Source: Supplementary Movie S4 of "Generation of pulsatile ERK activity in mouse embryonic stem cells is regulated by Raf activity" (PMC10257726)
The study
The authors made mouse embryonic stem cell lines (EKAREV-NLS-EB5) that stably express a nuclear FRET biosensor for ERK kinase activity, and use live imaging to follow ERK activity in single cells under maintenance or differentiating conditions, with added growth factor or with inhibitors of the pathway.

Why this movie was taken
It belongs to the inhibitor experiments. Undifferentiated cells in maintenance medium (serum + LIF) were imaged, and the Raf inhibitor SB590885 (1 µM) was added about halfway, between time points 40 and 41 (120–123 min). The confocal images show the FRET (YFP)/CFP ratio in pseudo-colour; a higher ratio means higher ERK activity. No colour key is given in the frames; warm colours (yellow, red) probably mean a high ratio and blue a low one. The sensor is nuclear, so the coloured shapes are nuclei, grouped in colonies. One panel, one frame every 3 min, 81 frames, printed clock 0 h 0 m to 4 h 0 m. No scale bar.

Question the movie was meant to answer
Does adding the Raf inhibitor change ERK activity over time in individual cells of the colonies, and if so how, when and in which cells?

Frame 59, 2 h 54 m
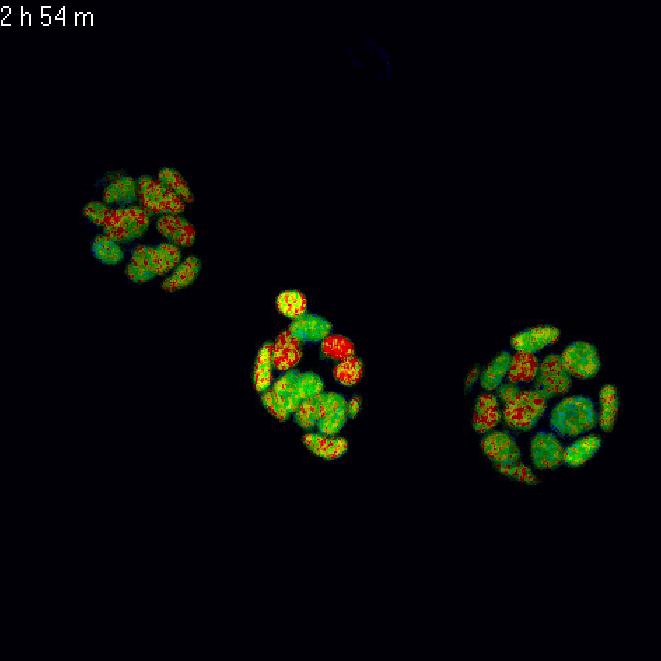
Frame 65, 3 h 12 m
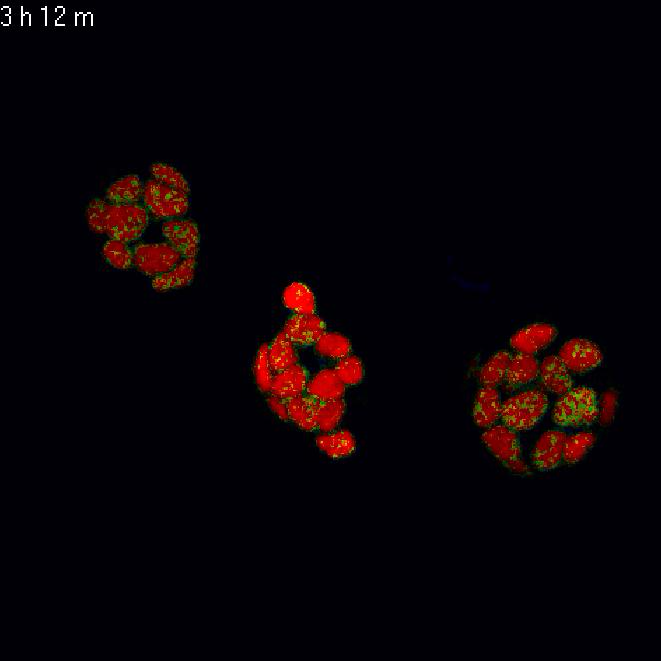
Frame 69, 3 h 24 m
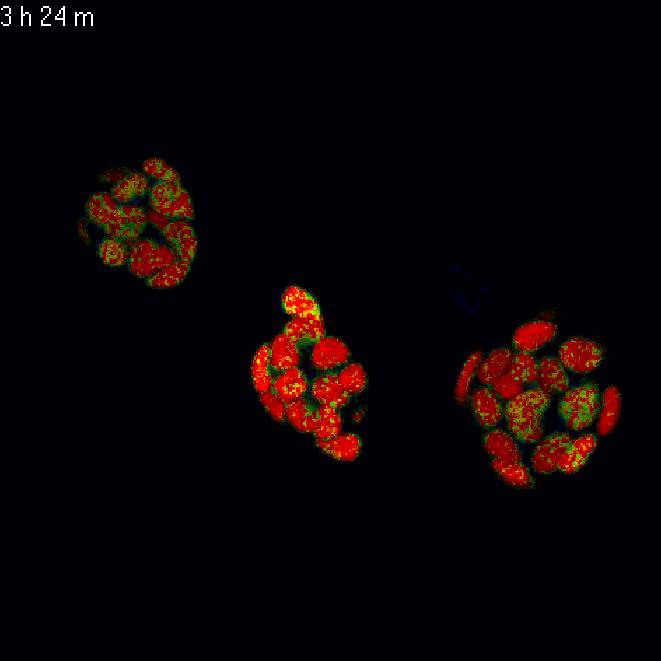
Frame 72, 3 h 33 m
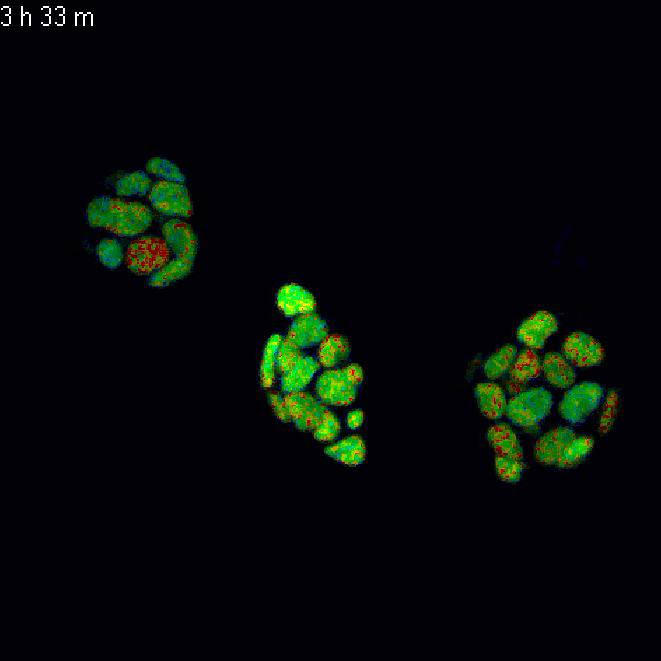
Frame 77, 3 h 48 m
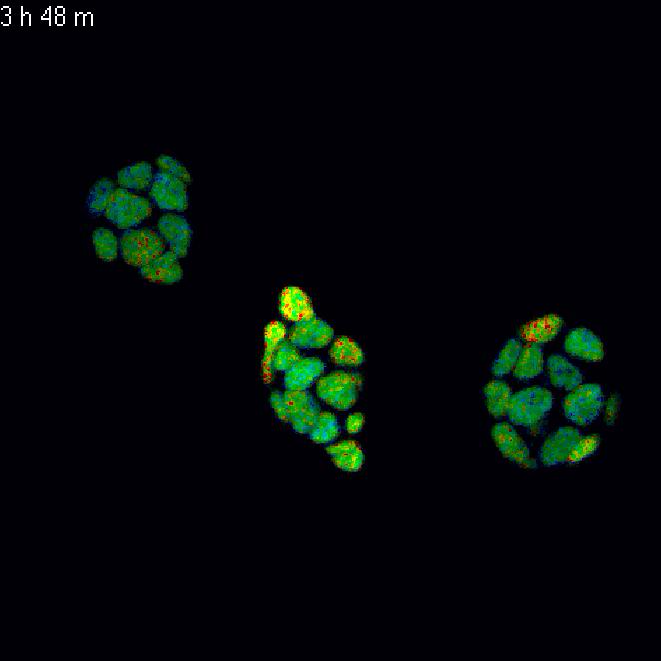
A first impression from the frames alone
Near-synchronous ERK plateau about an hour after the Raf inhibitor, in colonies that do not touch. Frames: at 3 h 3 m nuclei rise in all three separate colonies. From about 3 h 6 m to 3 h 24 m almost all read very high, and by 3 h 33 m most have fallen. No pre-drug pulse approached this breadth or duration. Established: ATP-competitive Raf inhibitors can activate wild-type Raf through dimers. Inference: timing shared by unconnected colonies points to something acting through the medium or on all cells, not cell-to-cell relay. A delay of roughly an hour is too long for simple drug binding. Slow mixing or uptake, slow loss of a feedback protein, a later disturbance of the medium or a mis-stated addition time could each explain it.

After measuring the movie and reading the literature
Delayed ERK surge after Raf drug, already published
About an hour after a Raf-blocking drug was added, nearly every visible stem-cell nucleus in three separate colonies showed high ERK activity for roughly 20-25 minutes and then fell back, a result the source paper itself describes and plots.

First, what could not be tested: the files hold no raw CFP or YFP, no vehicle movie, no second Raf inhibitor movie and no MEK inhibitor during the plateau. Cause and mechanism therefore rest on the paper and on other papers.

ERK in mouse embryonic stem cells normally fires in short, unsynchronised pulses. Here a Raf inhibitor, SB590885, is added at about two hours. The first reader saw nearly every nucleus in three separate colonies turn red together an hour later.

That is right. Before the drug only 4 of 1,075 nucleus-frames are mostly red, never more than one nucleus at a time. At frame 63 it is 22 of 22, at frame 69 28 of 28, at frame 73 none of 28. All 11 nuclei tracked through the event take part, with onset at frames 60-63 and offset at 69-71, and no resolvable order between colonies. A slower rise starts at about frame 55. Position and sharpness stay steady, and artificial shifts and blur would have been detected.

Some measurements cut the other way. In the left colony brighter nuclei were redder, though not in the right colony. The right colony's section changes in area as the plateau ends. A dim, probably dividing cell looked reddish for about 50 min before the drug. Another movie drifts slowly in colour before its treatment. None of these produces an abrupt plateau in three colonies, but they limit what can be said about its height and end.

The source paper reports the event: about 60 min after the drug, a wide pulse of 18-20 min simultaneously in all cells, 46 of 46, not with DMSO, EGFR or FGFR inhibitor. Figure 4C plots it and 4E shows frames 61-66. The authors attribute it to paradoxical Raf activation. Supplementary figures S7-S9 could not be opened.

Even the delay has a precedent. In cardiomyocytes 1 uM SB590885 did nothing to ERK1/2 at 20 min but activated it later, clearly at 1 h, which those authors thought may reflect falling drug levels. That activation lasted at least 8 h, so the short pulse here differs, and no inhibited phase precedes it. Why it ends after about 20 min is untested.

Conclusion: a real event, probably ERK activation caused by the drug, already the main inhibitor result of the source paper. The brief, shared on-off shape is a small residual question that this one movie cannot answer.

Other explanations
1. Effective drug dose passing through an activating window. (a) Falling, by metabolism, as the cardiomyocyte authors suggest for 1 uM: fits the delay; against, no early inhibition here and the rise is brief. (b) Rising, by slow uptake: fits pre-rise, jump and fall; against, the MEK inhibitor movie changes within one to three frames, though that is another drug and dish. Together about 0.45 as cause of the delay; untested.
2. Slow loss of a feedback protein. Fits the timescale; nothing tests it. About 0.25.
3. Later disturbance of the medium or mis-stated addition time. For: synchrony across colonies; faint drifting debris from about frame 55 to 74. Against: 46 of 46 cells in the paper and none with DMSO, but how many dishes is not stated in what I read. No movement above 2 px at the stated addition, so the movie does not confirm the addition time either. About 0.12.
4. Imaging or display artefact. For: raw channels absent, red saturated, brightness-redness link in the left colony, right-colony area change at the end. Against: brightness and sharpness steady, blur control would have been seen, measured ratios reach about 1.4-1.75 in Fig 4C. About 0.05.
5. Relay between colonies. Against: they do not touch and no colony order is resolved; 11 tracked nuclei cannot exclude a diffusible signal with a lag under a few frames. About 0.05.

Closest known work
PMC10257726 (source, opened): same event, same movie, same explanation. Left over: the pre-rise from frame 55 and the agreement between three colonies of one field, both minor. It cites its reference 19 for Raf-inhibitor-widened pulses in somatic lines; I did not open reference 19.
PMC8883496 (opened): nearest outside result. Same: SB590885, 1 uM, no ERK1/2 effect at 20 min, activation later and clear at 1 h. Differs: cardiomyocytes, blots not single cells, activation lasting at least 8 h.
PMC5662619 (opened in passages): SB590885 promotes RAS-RAF interaction; no time course of ERK in the passages read.
PMC8918804 (searched inside): mouse ES cell ERK pulses, no match for Raf inhibitor.
PMC9189677 (passages): RAF709 dose responses with an ERK reporter, reported as inhibition.

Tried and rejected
Field shift and focus loss, with artificial shift and blur as positive controls: not the cause of the onset; a section change in the right colony at the end is not excluded. Same red plateau in S1-S3: absent. Order of colonies: not resolved (p=0.31, 11 nuclei). Brightness as a driver of redness: strong in the left colony, absent in the right, so not a general explanation. Pre-drug long events in normal nuclei: longest red run is one frame. My first report said no one-hour delay was seen in PMC8883496; the fuller reading shows there is one, and this is corrected. Searches for a delayed synchronous pulse gave only the source paper as a direct match.

